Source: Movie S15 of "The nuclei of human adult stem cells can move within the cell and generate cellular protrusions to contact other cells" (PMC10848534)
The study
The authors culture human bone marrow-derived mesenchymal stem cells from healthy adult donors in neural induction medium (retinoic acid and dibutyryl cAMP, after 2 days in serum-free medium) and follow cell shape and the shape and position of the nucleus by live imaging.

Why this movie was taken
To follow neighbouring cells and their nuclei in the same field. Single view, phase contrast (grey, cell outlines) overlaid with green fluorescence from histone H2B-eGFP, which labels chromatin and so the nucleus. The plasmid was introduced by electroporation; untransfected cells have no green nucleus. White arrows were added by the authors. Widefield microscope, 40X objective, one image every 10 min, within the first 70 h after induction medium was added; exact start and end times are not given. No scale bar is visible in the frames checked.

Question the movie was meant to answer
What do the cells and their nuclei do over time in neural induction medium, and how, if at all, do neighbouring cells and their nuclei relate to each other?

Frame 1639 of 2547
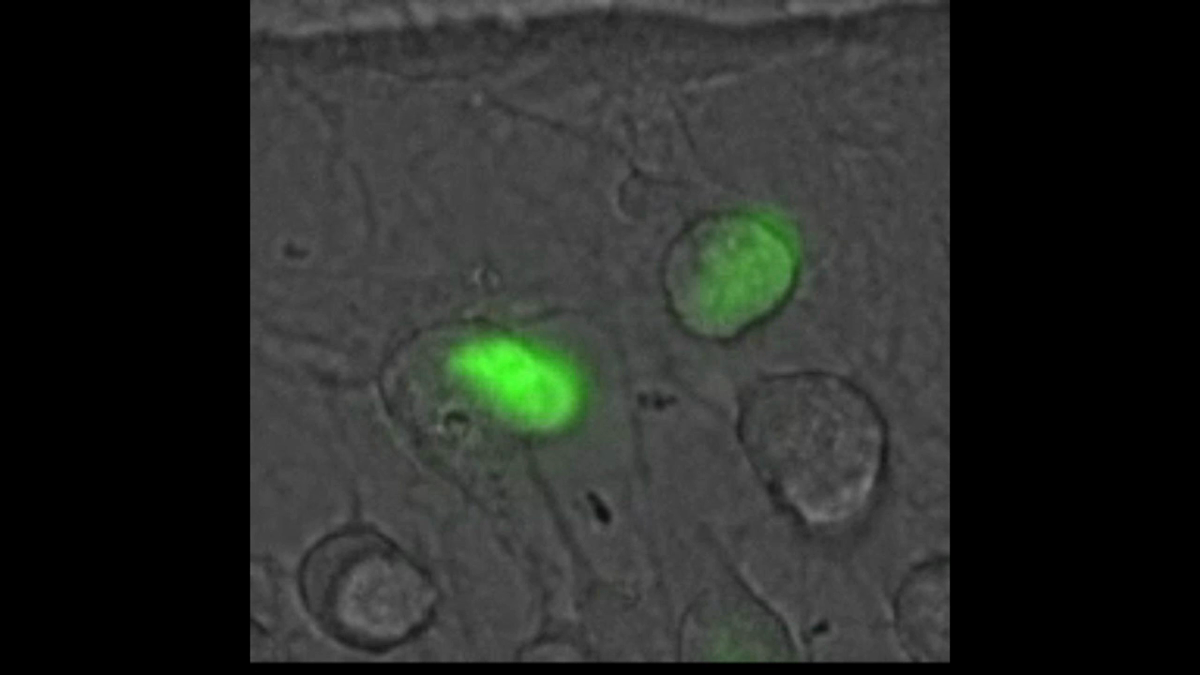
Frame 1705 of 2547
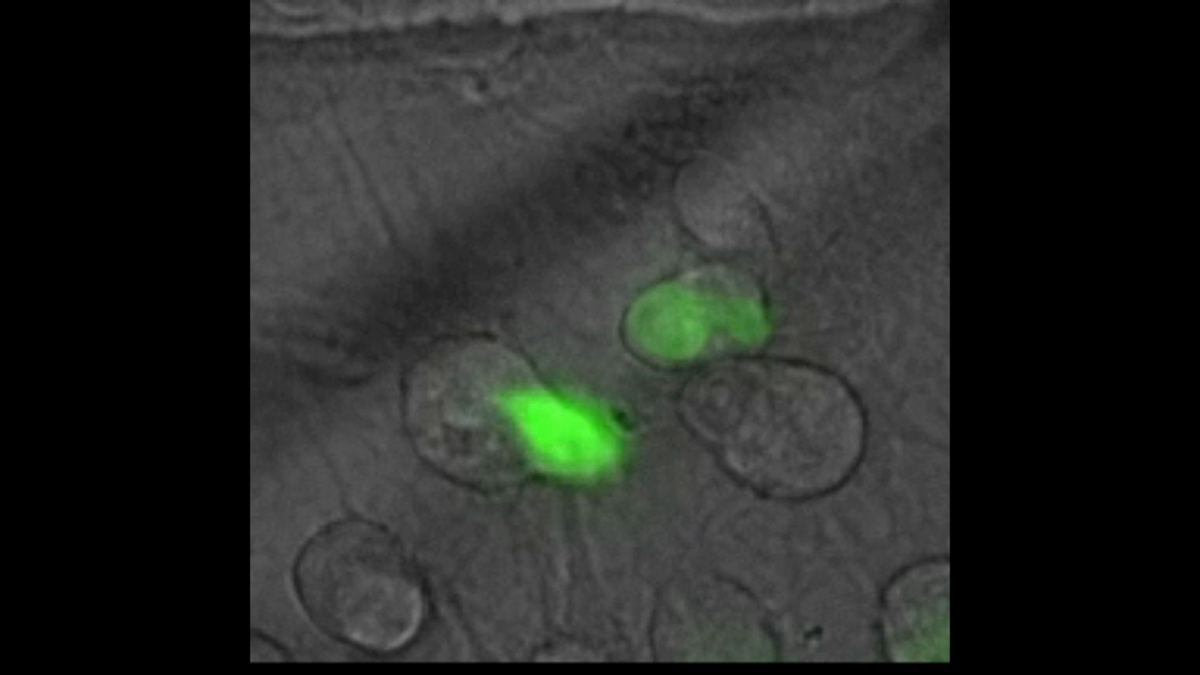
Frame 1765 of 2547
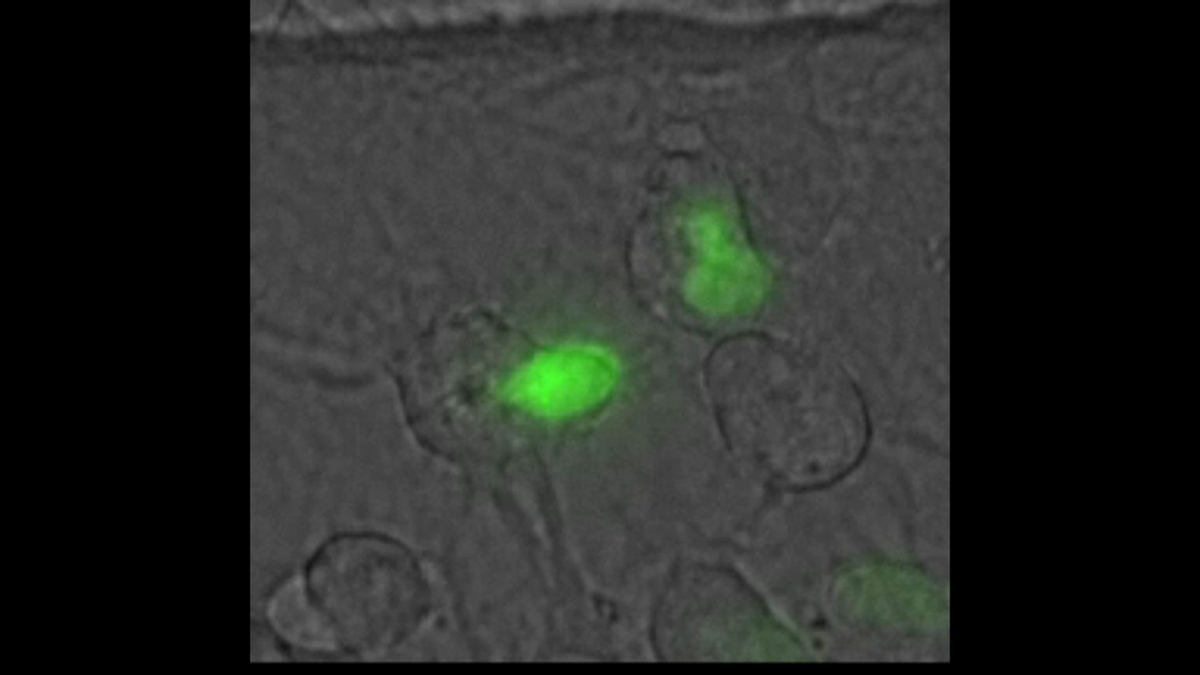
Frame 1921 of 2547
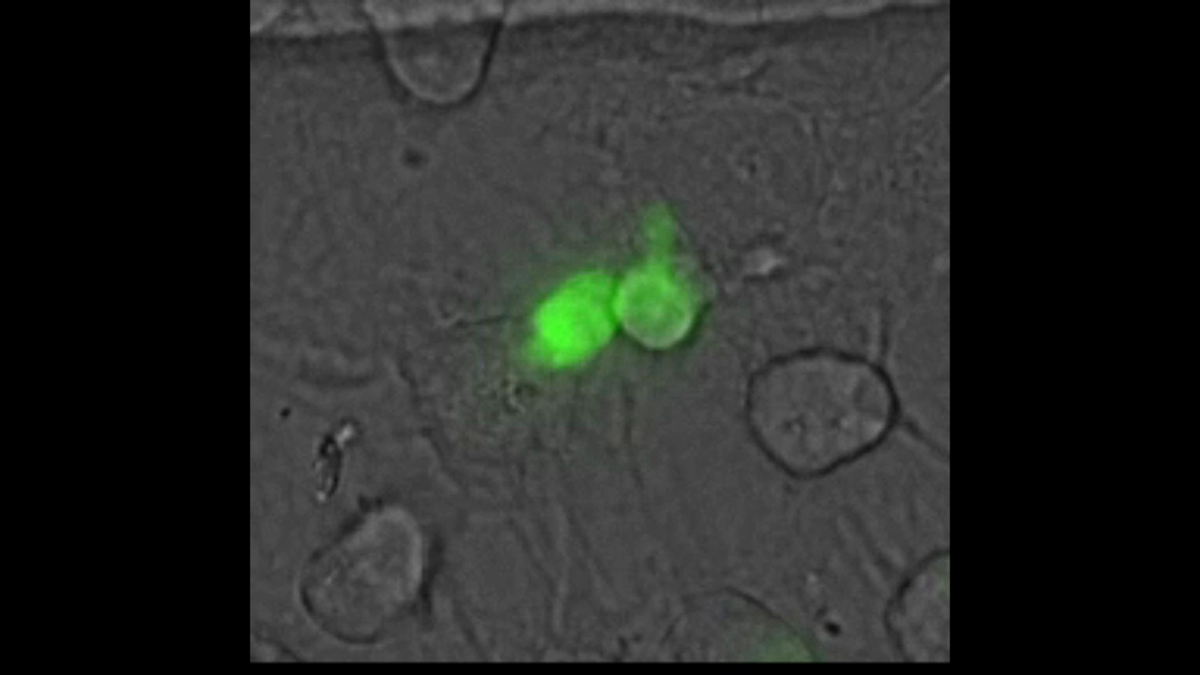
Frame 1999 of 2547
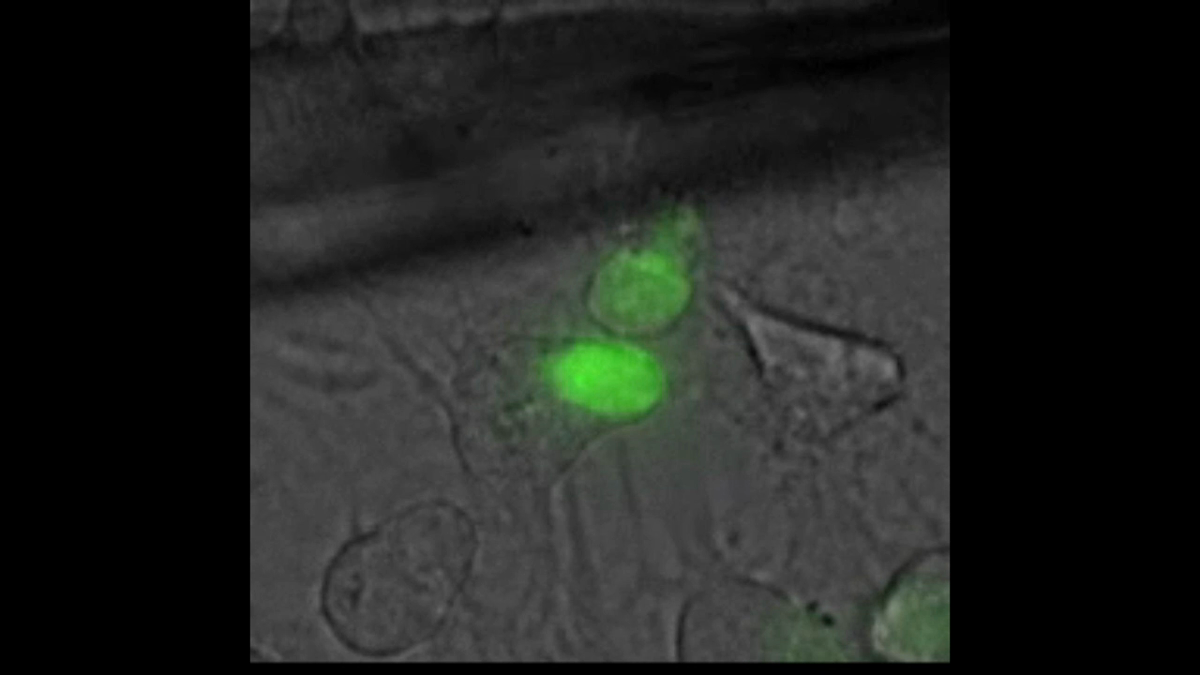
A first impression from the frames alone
A nucleus seems to start squeezing through a constriction and stall there for about 19 h. Seen: the nucleus is oval at 1639 and two-lobed by 1672, under an hour later at one image per 10 min. The lobes look fairly equal at 1672-1765. The trailing lobe is then a small knob at 1921 and a narrow tail by 2036-2254, while the other lobe stays round. At 2399-2545 the body's dark border crosses the nucleus at the neck, and the tail broadens again late on. Inference: chromatin may flow from body to bulge, never finish, and partly flow back. The notes record that the lobes persist, but not this change in how chromatin is shared between them. By contrast, the bright nucleus shows a brief waist near 1309 and is a smooth oval outside its body by 1382, so a similar passage can finish quickly. The unexplained point is what arrests one nucleus and lets the other through. A nucleus cut in two during division would be expected to separate, and this one does not.

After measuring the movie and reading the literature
Lobed nucleus becomes a lasting tailed nucleus
In a rounded human stem cell an oval nucleus becomes two-lobed in 20 to 40 minutes, its smaller lobe then loses about half its share of the DNA label over four to five hours and lasts as a thin tail, a change of shape the paper already describes in another cell.

Marrow stem cells that round up in neural induction medium swap flat oval nuclei for smooth, lobed or tailed ones. The question was whether one nucleus in Movie S15 is caught for 19 h part-way through a constriction. No channel or perturbation in the data can test that cause directly, so what follows is about shape, timing and label.

The shape sequence is real. On a clock that matches Fig. 7, the dim nucleus goes from oval to two-lobed in 20-40 min. The smaller lobe's share of H2B-eGFP falls from 0.27 to about 0.15 in four to five hours by two independent cuts, while the larger lobe gains nearly what the smaller loses; the share then stays at 0.13-0.14 by one cut and drifts to 0.09-0.12 by the other. The lobes were not equal, the late widening of the tail brings no consistent gain in label, and the bright nucleus offered as a completed passage has no waist in its outline.

A constriction does not start the lobing. In 2 of 2 lobed nuclei followed, this one and that of S13/S14, the lobes appear inside a smooth cell outline. Nor does a lasting tail mean a stalled passage: tails last in 2 of 2 other induced nuclei, and S11's forms directly and does not shrink. The single control movie has only an oval nucleus in a flat cell.

One result leans the other way. In both lobed nuclei the loss of label overlaps with the larger lobe pushing out of the body, and S13 shows a surface shoulder beside the nuclear neck. An opening in the cortex or the microtubule basket may therefore help to shift or hold chromatin after lobing. Late in the movie the share also follows projected tail length (rho 0.59), so tilt accounts for some of the variation, and projection overlap cannot be fully excluded earlier.

The paper already says lobed nuclei can become tailed while moving, shows it in Fig. 6, and shows this very nucleus in Fig. 7 as an example of contact. It reports actin-poor protrusions and leaves the mechanism open. The 2022 paper from the same line of work (PMC9712539) describes lobed nuclei with bridges. What is left as new is a measurement on two nuclei: the smaller lobe loses label and ends near one seventh of the total. Three-dimensional imaging of lamin, tubulin and myosin at the neck, or releasing it locally, would decide whether anything grips it.

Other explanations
(1) A cortical constriction starts the lobing and arrests a passage (the reader's full view): about 5%. For: a body border crosses the nuclear neck at about 2350-2545. Against: no surface neck at lobing in 2 of 2 lobed nuclei; the 'successful' comparison has no outline waist; Fig. 3B protrusions are almost devoid of actin filaments, though the neck and myosin were not examined.
(2) An opening in the cortex or in the beta-III tubulin basket acts after lobing, shaping the redistribution or holding the tail: about 30%, compatible with the best explanation. For: the shoulder in S13 and notch here; the border at the neck late on; in Figs 3A and 8A the tail points into or lies in a tubulin-rich body. Against: no direct image of a ring and no perturbation. Untested.
(3) Tilt, overlap or focus alone makes the apparent redistribution: about 15%. For: lobes can lie in different z-planes (Fig. 2C); late share follows projected length (rho 0.59); the early correlation is 0.37, p 0.07. Against: early length does not shorten while the share halves; head gain roughly matches tail loss; low share lasts while tail direction varies over tens of degrees.
(4) Failed division: under 2%; no condensed chromosomes or separation seen.
(5) Contact with the bright nucleus causes it: under 5%; lobes (about +36:50) precede the first contact arrowed in Fig. 7 (+38:10). In S13 a neighbour lies beside one lobe at 1801-1861, so contact in general is not excluded there.

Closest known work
PMC10848534 (source, opened): nearest. Same change stated and shown in Fig. 6, and this nucleus shown in Fig. 7. Left as new: only the measured label shares (0.27 to about 0.13 here; about 0.45 to 0.12-0.16 in S14).
PMC9712539 (passages opened): finger-, kidney-shaped and lobed hBM-MSC nuclei with nucleoplasmic bridges, protrusions, largest lobe leading in migration. Differs: returned passages do not follow a lobe shrinking to a tail.
PMC3206950 (passages opened): chromatin buds on a stalk inside large cytoplasmic blebs with lamin B1 breaks. Differs: small lamina-negative buds, not most of the nucleus.
PMC4328143 and PMC13761373: search abstracts only, not opened.

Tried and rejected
Rejected: equal lobes here; late backflow (cuts disagree); a completed squeeze by the bright nucleus; a spliced or wrong clock. My own first statements corrected on checking: S14's starting share was given as 0.26 because the opening cut misses near-equal lobes (neck cut 0.45); the S13 nucleus was described as mostly within a round body, but its large lobe protrudes with a surface shoulder from 1951; a firm plateau is only cut-dependent. Failed runs: checks (missing file) and 14 (no output); a check merged nuclei in several images and was replaced. The narrowest-slice cut fails once the join widens (0 of 9 images after 2480). Literature searches 30, 34 and 35 found no closer match; weak negative evidence.

